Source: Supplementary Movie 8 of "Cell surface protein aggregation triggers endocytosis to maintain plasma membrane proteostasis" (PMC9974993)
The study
The authors add antibodies and other ligands that bind cell-surface proteins to cultured human cells, and test what happens to the ligands and the proteins they bind, using imaging, biochemistry, inhibitors and mutant proteins.

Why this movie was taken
It allows a non-antibody ligand to be compared with the antibody used in most of the paper. Living SkBr3 cells (human breast cancer line, high in the receptor HER2) are shown in two greyscale panels. Left, labelled BS4: an antibody with four binding sites that recognises two different sites on HER2. Right, labelled WGA: wheat-germ agglutinin, a dimeric lectin that binds sugars (N-acetyl-glucosamine and sialic acid) on surface glycoproteins. Brightness in each panel is the DyLight650-labelled ligand; no separate membrane marker is shown. Imaging began immediately after the ligand was added. The printed clock (min:sec) runs from 00:00 to 05:00 over 31 frames, about 10 s apart. No scale bar is visible. Whether each frame is a single plane or a projection is not stated.

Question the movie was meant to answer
Where is each ligand over the first minutes after addition, does its distribution change, and how do the two ligands compare?

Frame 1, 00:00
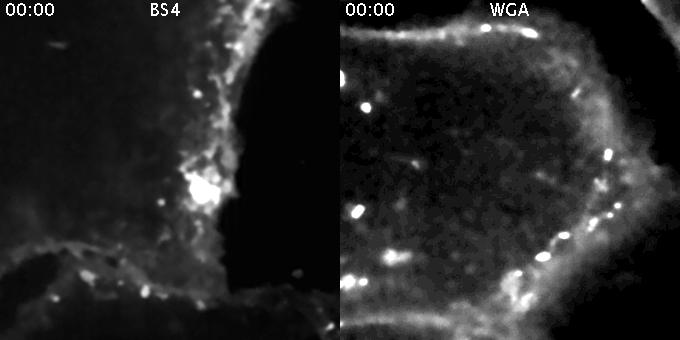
SkBr3 cells carry a dense layer of HER2 in their plasma membrane, and from other work this receptor internalises poorly and tends to concentrate on ruffles and other protrusions. HER2 also sits among many sugar-bearing glycoproteins. BS4, with four arms reaching two HER2 sites, can link receptors into extended networks. Dimeric WGA can similarly bridge sialic acid and N-acetyl-glucosamine chains, but across many different proteins. The experiment asks whether such crosslinking reorganises the surface or drives uptake, and whether that depends on an antibody or on HER2 at all.

Binding is already under way at the first time point. BS4 decorates the free margin of the cell as a folded, lacy network, probably ruffled membrane, with one intense mass at the edge and weaker label along the border with the neighbouring cell. WGA coats the periphery more evenly, as expected for a ligand with widespread targets, yet bright puncta already line the inside of the margin and a few lie deeper within the outline. The cell interior is otherwise dim in both. Those puncta could be early endocytic vesicles, surface clusters or ligand aggregates; without a membrane marker, one frame cannot separate them, so their movement will be the test.

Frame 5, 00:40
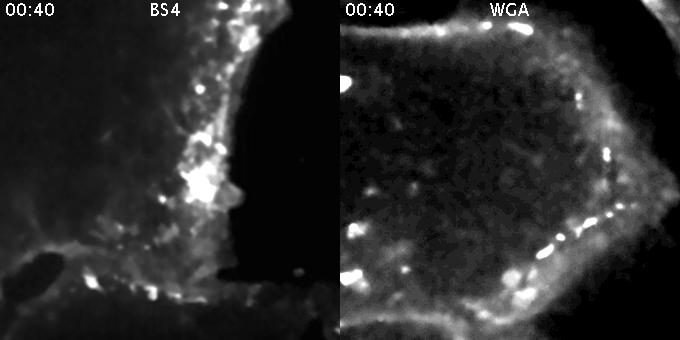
The two ligands are now behaving differently. BS4 is still binding: its signal rises by a quarter to a third within 40 seconds, over the flat interior as well as the margin, while total WGA hardly changes, so WGA was probably nearer saturation when imaging began. Within the mobile margin BS4-bound HER2 looks coarser, as lacy folds break up into beads and the bright mass spreads along the edge. Tetravalent crosslinking could cause this, but so could ruffles folding membrane onto itself, or more label reaching existing folds. Beside the mass, a rounded, thinly labelled protrusion swells out from about 00:20, either a bleb or a small ruffle. Small BS4 spots also appear just inside the border with the neighbouring cell, which might be early uptake or folds on the upper surface.

WGA gives the movement test a split answer. Most puncta lining the margin hold their places, as expected of anchored clusters or folds, although where the margin meets the cell border a ring-like group rounds into a soft spherical body by 00:40. Deeper puncta shift between frames and one bright spot is gone by 00:30, consistent with vesicles moving out of focus. They are probably internal, but they were present at 00:00, so this is not yet uptake caught happening.

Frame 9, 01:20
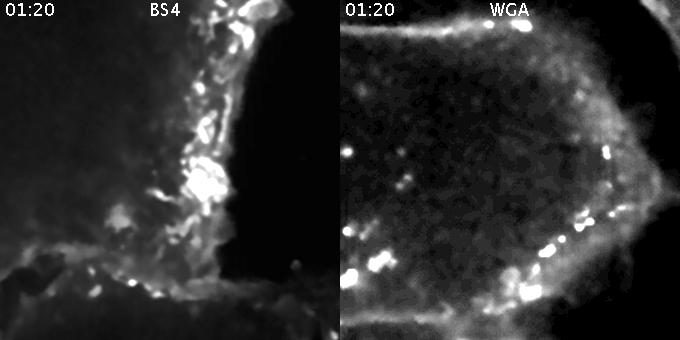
The WGA cell now gives stronger evidence that its deep label is internal, because the deep puncta behave like mobile carriers rather than fixed surface patches. One bright body resolves into two by 00:50. Nearby, a diffuse patch sharpens into a bright cluster by 01:00, probably by moving into focus, and then lies against a smaller spot by 01:20. This could be endosomes docking or fusing, though contact alone does not show fusion. Most margin puncta still hold their places while the thin leading tip draws back slightly, so they are probably anchored apart from the moving edge.

BS4-bound HER2 stays concentrated at the margin, where beads give way to elongated, worm-like strands. The rounded protrusion shrinks back while the bright mass beside it grows, its brightest area about 45% larger than at 00:40. Membrane folding back could add to the mass, but BS4 is still binding everywhere, so growth alone does not show receptors moving in. Crosslinked receptors may be gathering on folds or tubules of membrane, some of them possibly still open to the surface. Short strands reach inward from the margin, but the deeper cytoplasm remains dim, so substantial BS4 delivery there is not yet evident.

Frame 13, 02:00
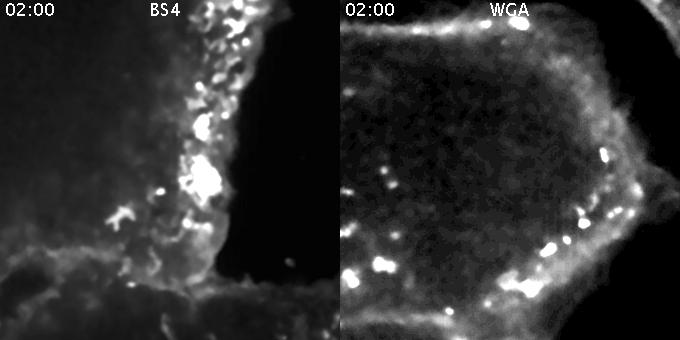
BS4-bound HER2 is being packed into shorter, more compact structures, and some now lie further in from the free margin. The long strand along the edge loses definition by 01:40, and a dense mesh of beads and short loops takes over that stretch. A tubule-like strand beside the bright mass shortens to a spot over the same period, as a membrane tubule might if it retracted, pinched off or tilted out of focus. Deeper in, a hazy patch sharpens into a bright, branched body by 02:00. This could be a tubular endocytic compartment, but a fold on the upper surface coming into focus would look similar. The strands thus look transient rather than a stable end state.

WGA's deep bodies keep moving: one bright spot disappears, a small pair shifts and stays together, and a larger elongated body turns. This supports mobile endosomes. Most margin puncta stay put, but those near the retracting tip rearrange, so that group is less firmly anchored than it seemed.

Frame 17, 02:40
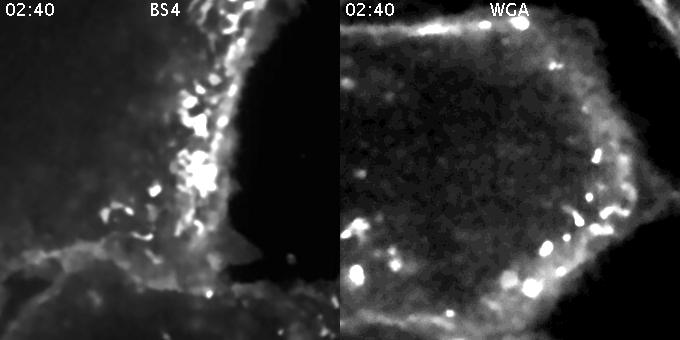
WGA's deep carriers now look tubular as well as vesicular. At 02:20 a beaded line links the inner group of bodies to a bright one that was elongated at 02:10, and by 02:30 the line has resolved into a cluster and a separate pair. A tubule stretching and breaking, or vesicles briefly aligned along a microtubule, would fit, and both favour endosomes over surface folds. At the margin, puncta near the tip become short curved strands, so WGA too can generate strand-like structures without targeting HER2 alone. Further back, an elongated patch resolves into a bright body and a softer round one lying on its inner side.

In the BS4 cell, the dense mass loosens into a lobed rosette, while the deep branched body reshapes into a curved, fragmented strand. Between 02:30 and 02:40 the cell pushes out a thin, pointed protrusion beside its neighbour, smoothly labelled and free of clusters. Its label is about as bright as the flat, unclustered cell surface and fades toward the tip. Diffuse HER2 therefore probably does enter the new membrane, while the clusters are left behind, perhaps because crosslinked complexes are too large or too tethered to spread quickly.

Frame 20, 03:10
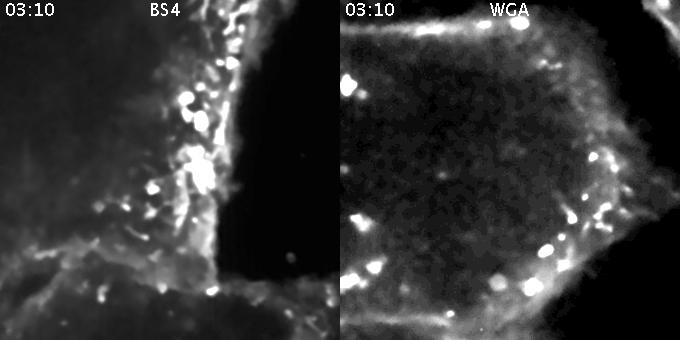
The BS4 cell withdraws its pointed protrusion within about 20 seconds: it is smaller and blurred at 02:50, and by 03:00 a straight edge has replaced it. Further along the free margin, label that began to line up at 02:40 becomes a long bright band by 03:00. Both stretches probably folded back or lifted like ruffles, stacking labelled membrane edge-on and concentrating the receptor it carries. Behind the margin BS4-bound HER2 takes two forms at once: some clusters round up into larger, smoother bodies, while below the dense mass a new long strand thickens. The deep curved strand separates into spots. Tubules vesiculating into endosomes could explain the rounding, as could surface invaginations closing, but with a strand growing alongside, neither scission nor a general shift to round bodies is shown.

WGA's deep carriers continue to reorganise: the small pair becomes one elongated body by 03:10, through fusion or tight clustering, while the bright body below it lengthens. Another large body enters the field by 03:00, and a small spot appears mid-cell, then dims by 03:10, probably a carrier crossing focus. Near the tip, curved strands break into puncta, echoing the BS4 cell and suggesting that this remodelling does not require an antibody.

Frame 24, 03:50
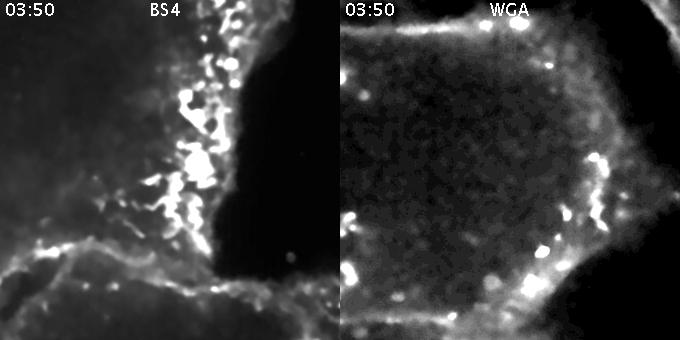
BS4-bound HER2 is being gathered from the collapsed margin into a new set of thick strands. Where the pointed protrusion withdrew, label first sharpens into a line along the edge by 03:20. It then breaks up, and by 03:50 coarse, beaded strands lie just behind a dim rim. Ruffle collapse probably sweeps crosslinked receptors inward and packs them into folds or tubules. Farther in, separate rounded bodies join into a V-shaped structure, and strands from the dense mass reach deeper. Rounding was therefore not a one-way step to sealed endosomes; linked surface invaginations or tubules that fuse again both remain possible.

WGA does the same near the tip: two puncta merge into an arc by 03:30, which extends into one winding strand by 03:50, strengthening the case that neither an antibody nor HER2 targeting is required. WGA's deep carriers remain mobile, with one cluster separating into lobes while drifting, although the lower pair's abrupt dimming at 03:20 may be loss of focus.

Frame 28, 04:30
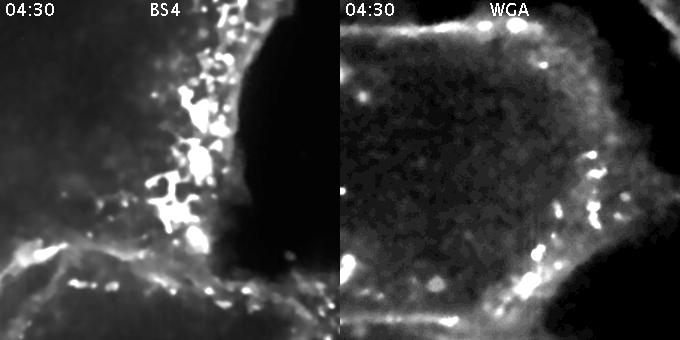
The WGA cell now gives its clearest sign of inward transport. The soft round body that separated from the margin cluster drifted less than about one diameter by 04:00. It then travels roughly three diameters in 30 seconds, away from the tip and parallel to the cell border, at an uneven pace but with its size unchanged. Such directed travel fits a large endosome or macropinosome hauled along microtubules, probably by dynein, better than a surface fold, and its start at the margin makes recent uptake plausible. Near the tip, the winding strand parts by 04:10 and is a row of short pieces by 04:30, so these strands form and break within a minute.

BS4-bound HER2 stays concentrated behind the margin. Its strands knit into thick branched bodies, and the lowest one shortens into a compact mass. Meanwhile the cell pushes out another dim, thin sheet from 04:10, pointed by 04:30. A bright spot stays behind as the edge advances, supporting the idea that clustered receptors lag behind fresh membrane. In the neighbouring cell, spots beneath the border lengthen into a short chain, so remodelling occurs at contacts too, though scission remains unproven.

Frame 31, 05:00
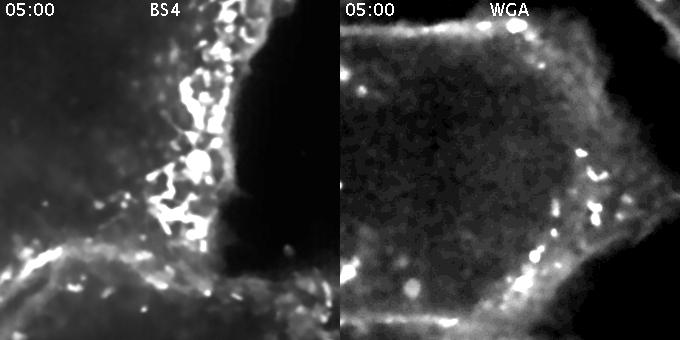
BS4-bound HER2 opens from compact masses back into a connected mesh. Loops appear in the middle of the dense zone, and the lowest branched body joins the compact mass beside it by 04:50. Compaction is thus reversible, arguing that many of these bodies are linked tubules or surface invaginations rather than sealed endosomes. The dim sheet narrows to a thin spike that persists, while a second dim, cluster-free flap comes into view below it by 04:50 and shrinks by 05:00. In the neighbour, the chain loses its middle spot by 04:40, its pieces separate and a spot appears deeper by 05:00, compatible with tubule fission or loss of focus.

WGA's large round body goes one further diameter by 04:40, then nearly stops: a run and pause expected of motor-driven transport. Near the tip, one strand piece moves inward while another bends into an arc.

After five minutes total BS4 signal has more than doubled, so binding continued throughout, while WGA rose only about 15%. Both ligands mark strands that break up and rejoin; BS4 remains concentrated behind the margin, whereas WGA has clearer mobile carriers. Such strands therefore do not depend on an antibody or HER2-specific binding, though scission remains unproven.

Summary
SkBr3 cells display HER2 and many other glycoproteins at the surface, and each multivalent ligand can crosslink its targets. Both ligands are bound at 00:00, but BS4 keeps accumulating: its total signal more than doubles by 05:00, over the flat cell surface as well as the margin, while WGA rises only about 15%. BS4-bound HER2 starts as a lacy network along the free margin and forms worm-like strands by 01:20. By 03:10 round bodies, a new long strand and a bright line along the withdrawing edge coexist; these reorganise into thick strands by 03:50 and a connected mesh by 05:00. Label extends further inward than at the start, but little reaches the deep cytoplasm. Active ruffling probably helps sweep label inward: thin sheets extend around 02:40 and 04:30; the first withdraws within 20 seconds and the second narrows to a spike.

WGA coats the periphery more evenly and also marks margin puncta and deep bodies from the first frame. Margin puncta form a winding strand by 03:50 that is broken by 04:30. Deep bodies move throughout. One large round body, part of a margin cluster early on, separates from about 02:10 and travels inward between 04:00 and 04:40. Surface-connected folds or tubules and endosomes probably coexist.

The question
The movie answers partly. Redistribution is clear for both ligands. BS4 stays concentrated behind the margin but changes from lace to coarse strands and mesh (00:00, 01:20, 03:50, 05:00); continued binding accounts for part of its brightening, so brightness alone does not measure concentration. WGA occupies the surface, margin puncta and deep bodies; its strand at 03:50 resembles BS4's, so neither an antibody nor HER2-specific binding appears necessary. Whether either ligand triggers the strands, or simply labels membrane traffic already under way, cannot be told without an unliganded cell; in a companion movie with GFP-GPI marking membrane, the margin ruffles before BS4 is added. WGA's moving bodies favour internal carriers, although the deep ones were already present at 00:00. BS4 uptake is less clear here, though another tetravalent biparatopic HER2 antibody is found in lysosomes by four hours (PMC8213836). Without a membrane marker or surface-accessibility test, internalisation cannot be proved for either, and the few cells in view preclude comparing rates.

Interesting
1. BS4 bodies repeatedly round up and reconnect (03:10, 03:50, 05:00). They may be linked tubules or open invaginations rather than sealed endosomes. Remodelling is clear; topology is uncertain. A membrane-impermeant quencher during imaging, plus correlative electron microscopy, would test whether they are open.

2. BS4 clusters lag behind freshly extended sheets (02:40, 04:30), yet the 02:40 sheet carries smooth label about as bright as the flat cell surface. Diffuse HER2 probably enters while crosslinked clusters do not. In a companion movie, sheets at 05:00 carry substantial GFP-GPI but little BS4, so thin membrane alone is unlikely to explain the dimness there. Confidence is moderate. A membrane dye in these cells, and a monovalent Fab for comparison, would test whether crosslinking is the cause.

3. WGA's large round body drifts less than about one diameter from 02:10 to 04:00, then runs inward about four diameters by 04:40 and nearly stops. Motor transport of a macropinosome or large endosome is likely, but the carrier's identity is unknown. Fluid-phase dextran and Rab5 would identify it; nocodazole or dynein inhibition would test the transport.

